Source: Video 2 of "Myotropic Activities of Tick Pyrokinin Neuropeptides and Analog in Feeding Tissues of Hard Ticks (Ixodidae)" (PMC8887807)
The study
The authors dissect unfed adult female ticks, apply tick pyrokinin (PK) peptides or a synthetic PK analog to the exposed feeding tissues, film them, and test whether the tissues respond.

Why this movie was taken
It accompanies the observations on the cheliceral digits (mouthparts) of the brown dog tick, Rhipicephalus sanguineus; matched by file number, as the file has no descriptive caption. The tick is pinned and opened from the dorsal side to expose the pharynx-esophagus; midgut, tracheae, rectal sac, reproductive tissue and synganglion were removed. Colour stereo-microscope video with no fluorescent marker. One view at a time, treatment printed above: the first frame reads "saline", the last "PK analog (10 μM)", "same tick"; framing differs between them. Other segments in between are possible. In the 10 μM assay each treatment was filmed for 1 min, 3 min after application, at about 26 °C. No clock or scale bar is visible in these two frames; playback speed is not stated.

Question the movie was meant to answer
Does movement of the cheliceral digits differ between saline and PK analog in the same tick?

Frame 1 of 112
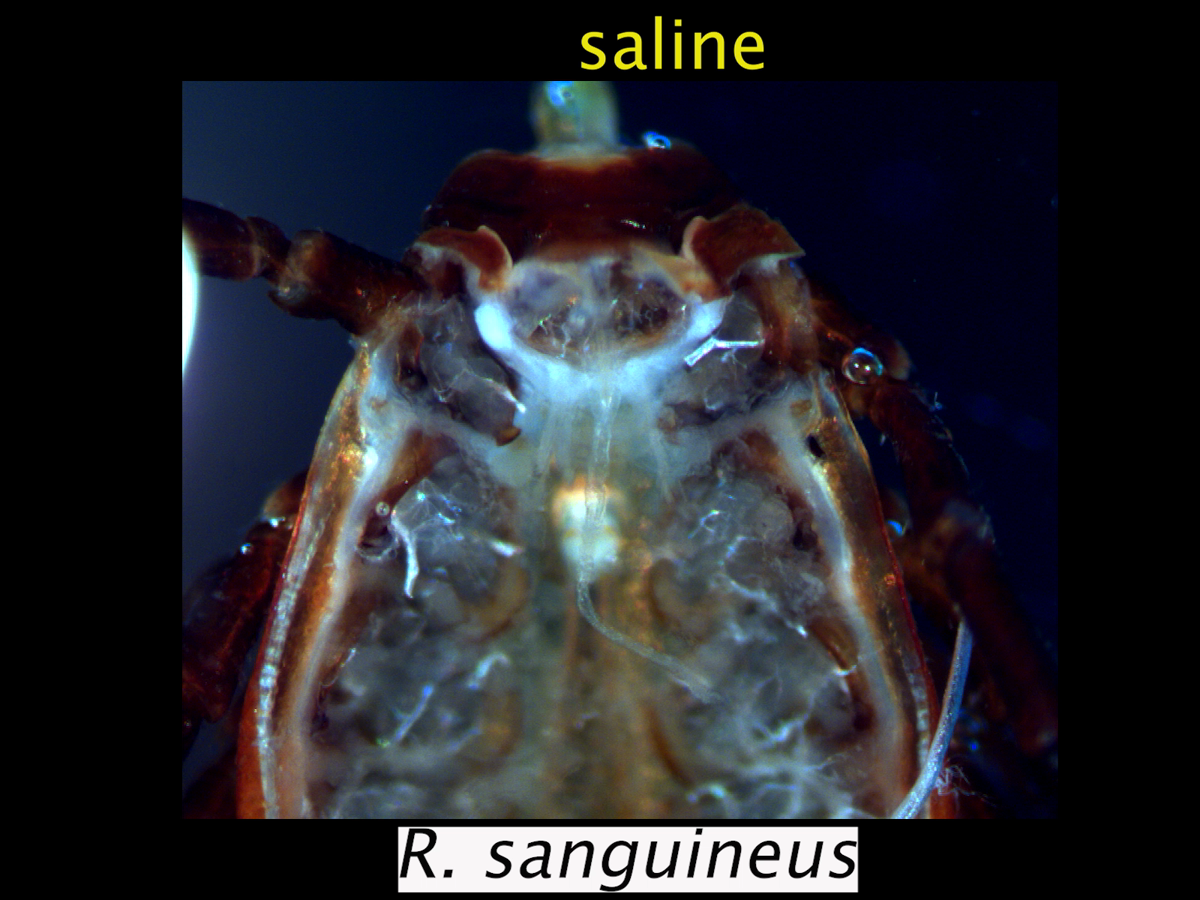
The system is the feeding apparatus of an unfed female brown dog tick, opened from the back. In ticks, paired chelicerae run forward from the capitulum, and their toothed digits cut the host's skin. Muscles in the cheliceral bases work the digits through tendons, while dilator muscles open the pharynx to suck blood into the esophagus and on to the midgut. The synganglion normally drives these muscles. With it removed, a response to the PK analog would point to peptide action in the periphery, on muscle or on remaining nerve endings. Pyrokinins act through G-protein-coupled receptors, which typically raise calcium in the target cell. The experiment asks whether this changes digit movement.

Here the tick is in saline, the baseline condition. The sclerotized capitulum is intact, and its opened rear exposes pale tissue, probably muscle and connective tissue around the pharynx. A thin, translucent tube, probably the esophagus, runs back along the midline and ends loose, as expected once the midgut is gone. A whitish body lies along it where the synganglion normally sits, possibly leftover neural or sheath tissue. Silvery tracheal stubs remain among the leg-base muscles. The mouthparts leave the view at their base, so the digits are not visible, and one still cannot show whether any muscle is contracting.

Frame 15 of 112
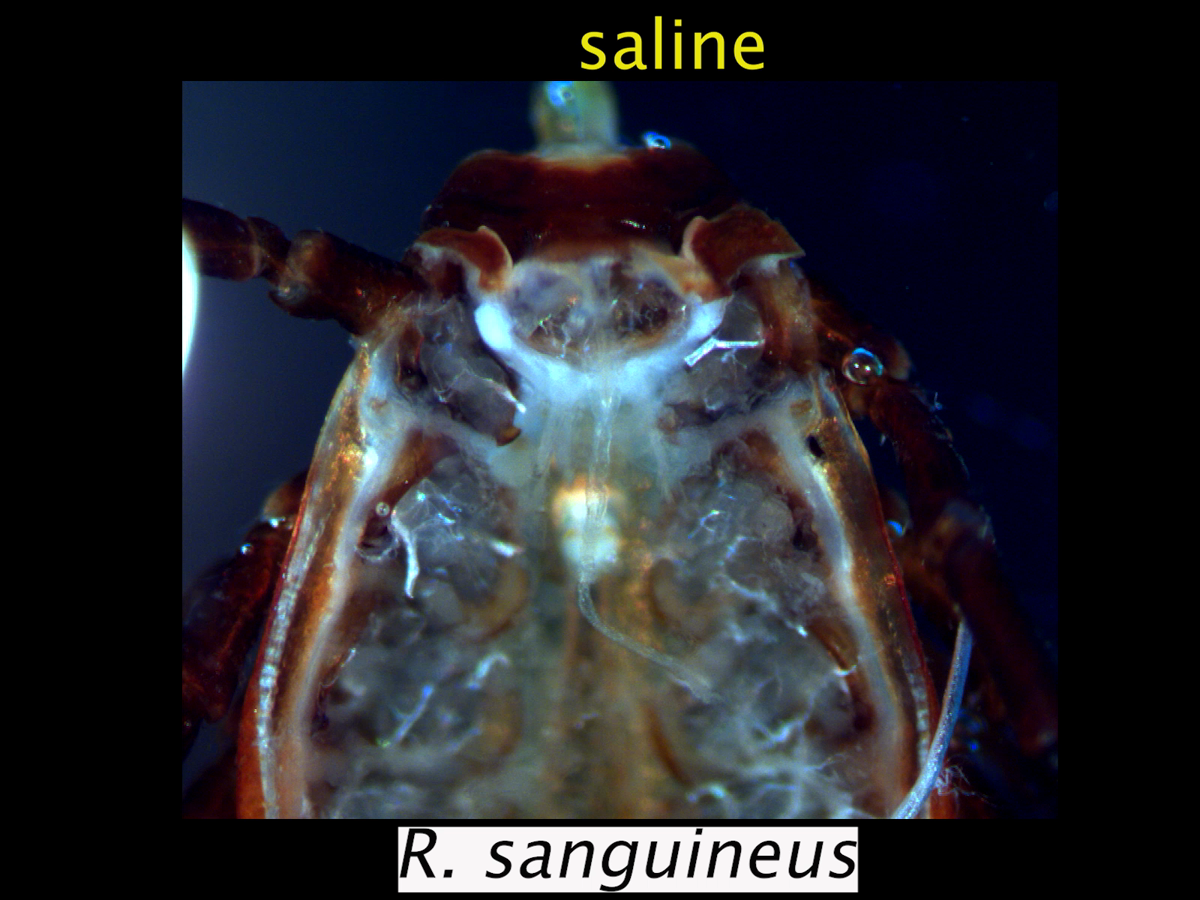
The opened feeding apparatus stays quiet in saline. The pale tissue behind the capitulum and the leg-base muscles keep their shape and position, and no contraction or peristaltic wave appears at the pharynx-esophagus. The presumed esophagus only sways slowly sideways around frames 13 to 15, by less than a tenth of its width. A tracheal stub among the leg-base muscles also drifts slightly, so slow fluid movement is the likelier cause than muscle.

This fits a preparation that has lost its central motor drive. Without the synganglion, muscles that depend on motor neuron firing should stay relaxed unless they, or cut nerve endings, become active on their own. The stillness also suggests that neither dissection injury nor saline is triggering sustained activity in these tissues at the moment, which is useful for the later comparison with the PK analog. It does not show that the muscles can still contract.

The cheliceral digits remain outside the view, so their baseline is still unknown.

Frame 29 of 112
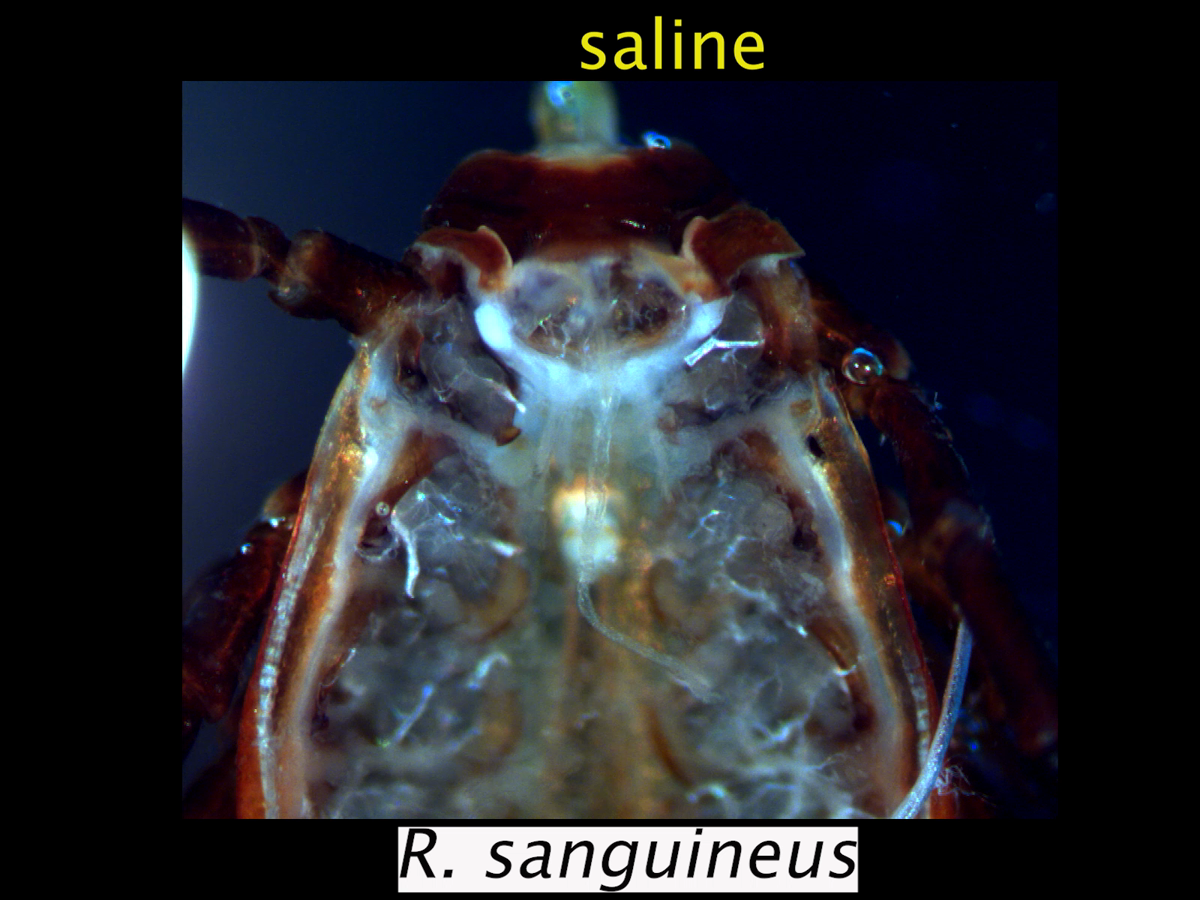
The feeding apparatus is still quiescent in saline: the presumed esophagus settles from its slight sway by frame 17 and then lies still, and the tissue around the pharynx and the muscles at the leg bases hold the same shape and position. The first leg, whose muscles also normally take their drive from the synganglion, does not flex either. This extends the resting baseline and makes slow, sustained shortening of these muscles unlikely, since its effect would have built up by now. Quick twitches of the esophagus are also absent in the consecutive frames.

The identity of the whitish midline body is less certain than the first note suggested. In ticks the female genital opening also lies between the leg bases, so this could be a remnant of the vagina attached to the ventral wall rather than neural tissue. Its stillness does not separate the two. The cheliceral digits are still out of view, so their saline baseline is unknown.

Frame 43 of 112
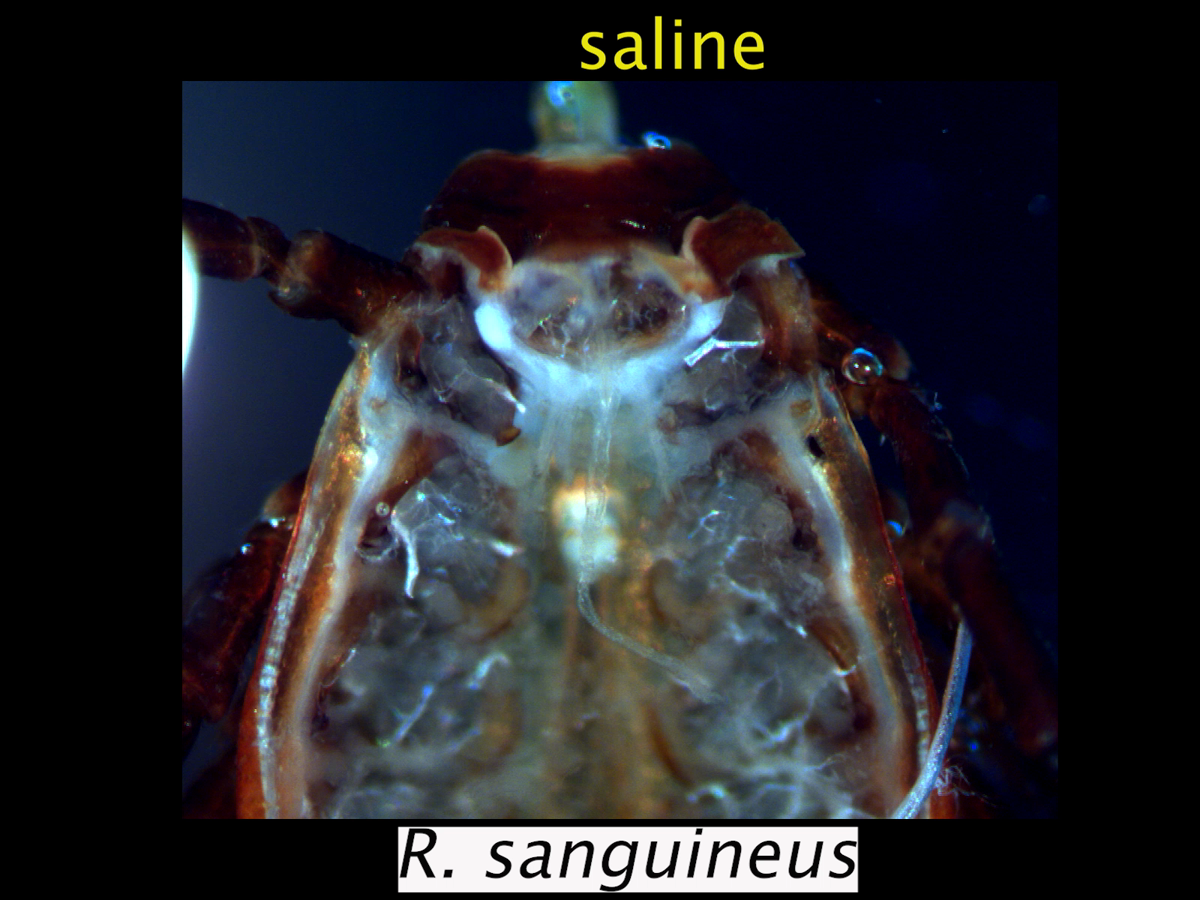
The feeding apparatus remains at rest in saline. Across this interval the tissue around the pharynx, the presumed esophagus down to its loose rear end, and the muscles at the leg bases show no twitch and no lasting displacement.

The esophagus is the informative part. In many arthropods, foregut muscle can contract rhythmically even when cut off from the central nervous system, and the same study's preparation of another tick, Ixodes scapularis, shows a comparable tube jerking intermittently in saline. Here the tube neither narrows nor swings at its free end from frame to frame, so this movie gives no sign of such spontaneous activity. Any intrinsic drive in the exposed tissue is therefore probably weak or absent without added peptide. The cheliceral digits still lie beyond the view, so this quiet applies to the exposed tissues and cannot be extended to the digits.

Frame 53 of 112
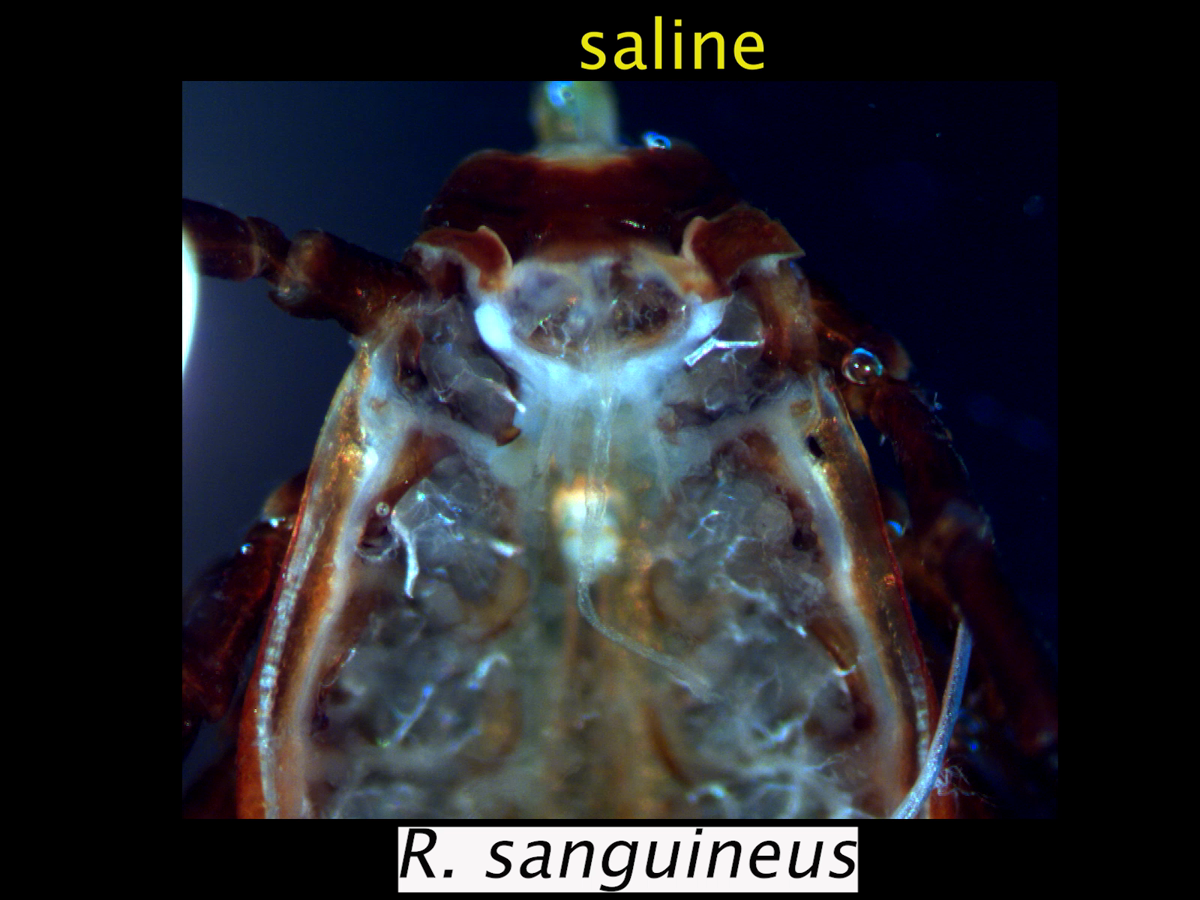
The feeding apparatus stays at rest in saline, with no lasting change in the tissue within the opened rear of the capitulum, the presumed esophagus or the leg-base muscles. The first leg and its exposed base muscles also hold their posture.

The capitulum gives the closest indirect view of the digits. In ticks, the muscles that work the digits lie in the swollen cheliceral bases, which reach back into this region, so strong, repeated contractions there might tug on neighbouring tissue or tracheal stubs. The tissue does not shift, and a loose tracheal stub among the leg-base muscles only sways slowly and slightly, as it would in moving fluid, without any twitch. This weakly suggests that the cheliceral muscles are also quiet without peptide. The test is limited, because the stiff cuticle could hide the muscles' shortening. The digits remain out of view, so their saline baseline is still not shown directly.

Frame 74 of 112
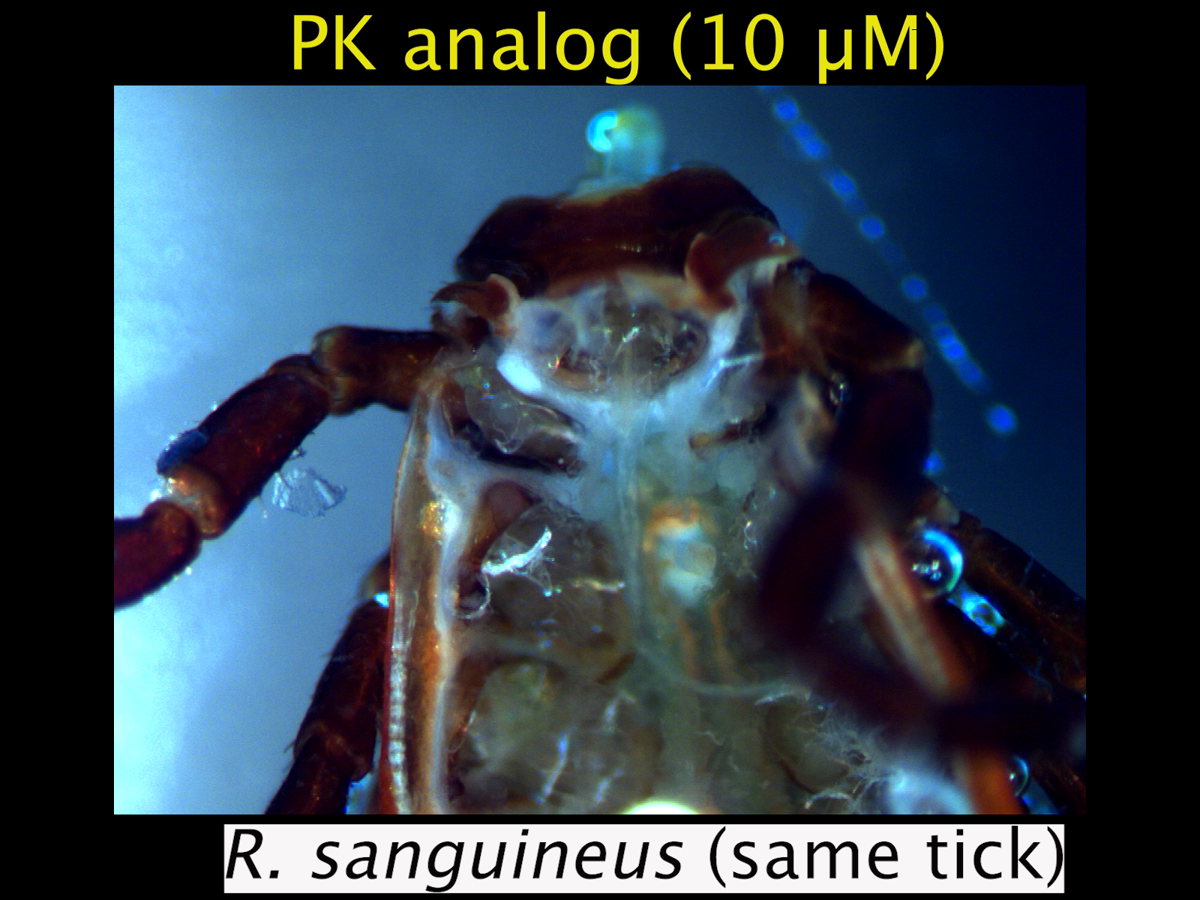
The feeding apparatus has now had 3 minutes with 10 μM PK analog, long enough for receptor-triggered calcium signalling to begin, but this first treated view cannot show whether any muscle is contracting. The tissue behind the capitulum keeps roughly its saline shape, with no obvious sustained contracture. The mouthparts now appear to their rounded front end, but blurred, so separate cheliceral digits cannot be made out.

The first leg bends further back, and on the other side a leg probably folds over the body. Peptide-driven leg muscle could do this, but the change happened off camera, and the whole tick sits differently, so handling or adding the solution is at least as likely.

The presumed esophagus, which overlay the whitish body in saline, now runs beside it. The two are therefore probably not attached, which weakens the first note's neural-remnant idea and favours a genital remnant on the ventral wall.

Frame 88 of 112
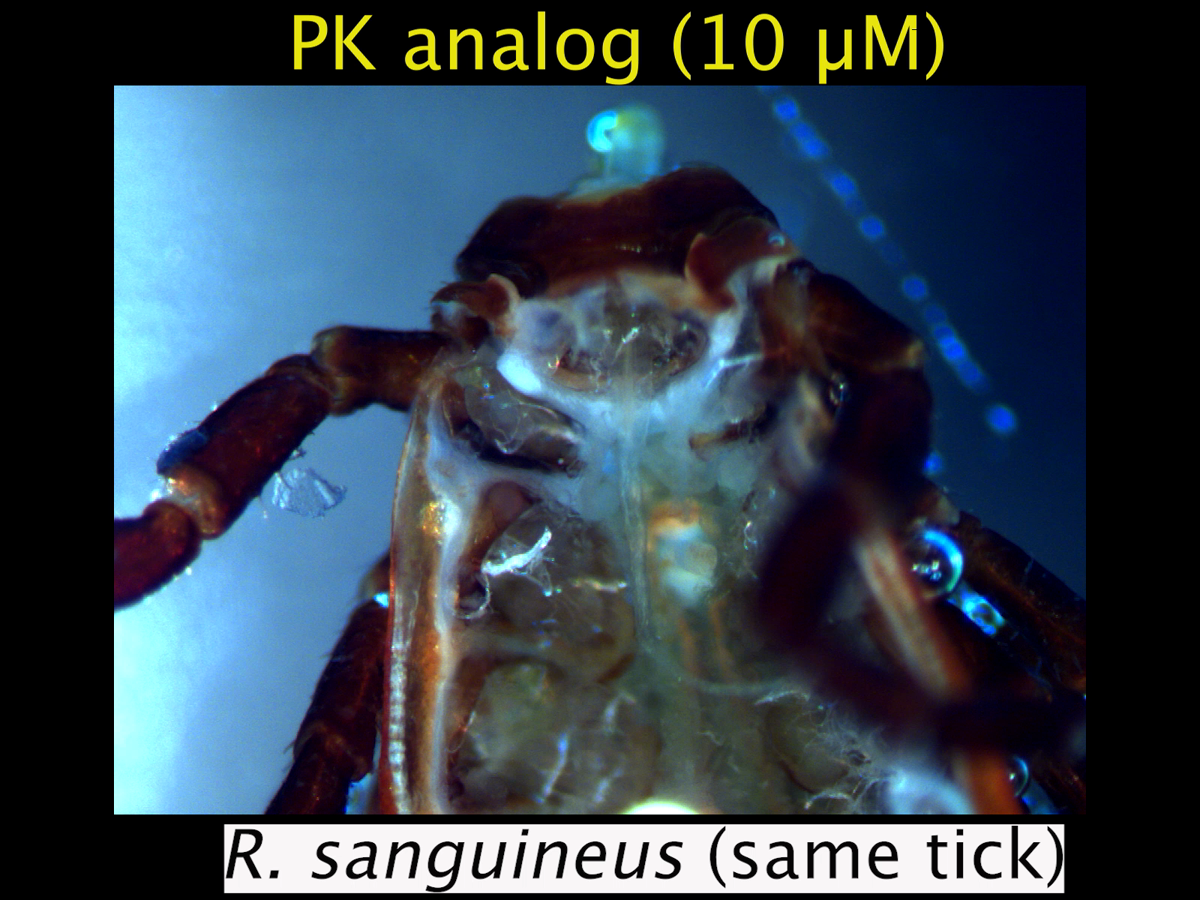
The esophagus is now contracting in pulses in the PK analog. It starts the interval deflected, relaxes by frame 76, then jerks away from the whitish body at frames 81 and 86, each time easing back within about two frames, so it lies crisp and near that body again by frame 88. Each swing is roughly a sixth of the tube's width, and larger toward the rear than at its front attachment. The whole tube shifts together without evident narrowing, and its rear bend slides slightly toward the head and then back.

A tube held at the front and pulled in this way fits muscle tugging on it, either the pharynx or the esophagus' own muscle shortening. In ticks, pharyngeal dilators widen the pharynx and their relaxation squeezes blood into the esophagus [PMC6957509]. Faint flicks of the tissue inside the opened capitulum during the pulses support a pharyngeal part. Without the synganglion, the drive is probably local, in muscle or surviving nerve endings. Tracheal stubs and the whitish body stay still, so fluid flow or drift of the tick is an unlikely cause.

The legs keep their new posture without bending further, which favours handling as the cause of the earlier change. The blurred mouthparts show no displacement, and individual cheliceral digits still cannot be resolved.

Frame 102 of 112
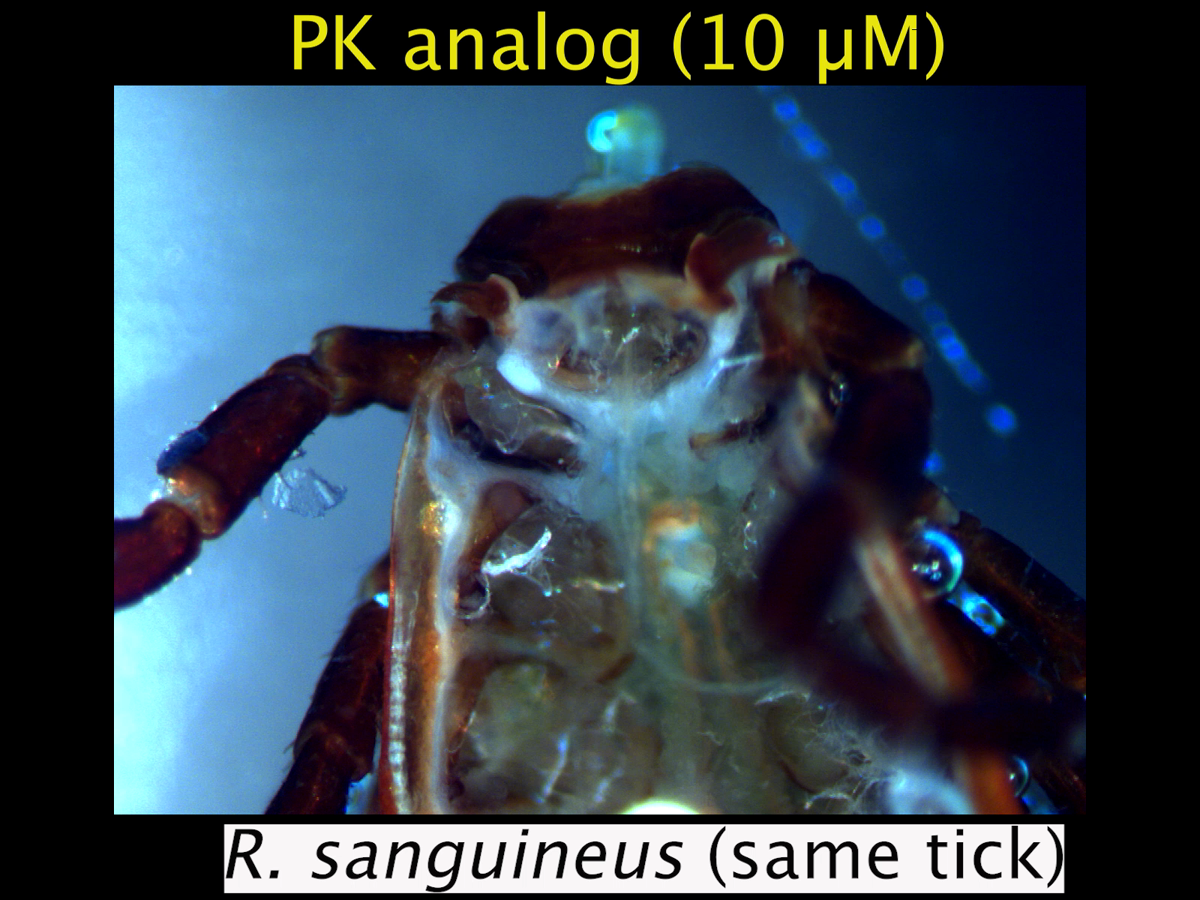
The esophagus keeps pulsing in the PK analog, now in a regular rhythm. It jerks away from the whitish body at frames 92, 97 and 102, each pulse following the one before by five or six frames, as the previous pair did. The earlier two pulses in this interval peak in one frame and settle within the next two, while the interval ends at the peak of the third, which is why the tube finishes soft-edged and displaced. The pulses are also stronger than before, reaching about a quarter of the tube's width toward the rear.

A repeated, stereotyped fast swing and slower return is what rhythmic muscle contraction produces, and it rules out one-time settling. The whitish body, tracheal stubs and cut body wall stay put, so neither drift nor flow explains it. All levels of the tube move in the same frame, so no wave is seen travelling along it, though a fast one could not be resolved. The saline segment showed nothing comparable, which is what a peripheral peptide action would predict. Whether the pacing comes from pharyngeal muscle, esophageal muscle or surviving nerve endings is not shown.

The legs do not twitch with the pulses. The mouthparts show no displacement, and the digits remain too blurred to judge.

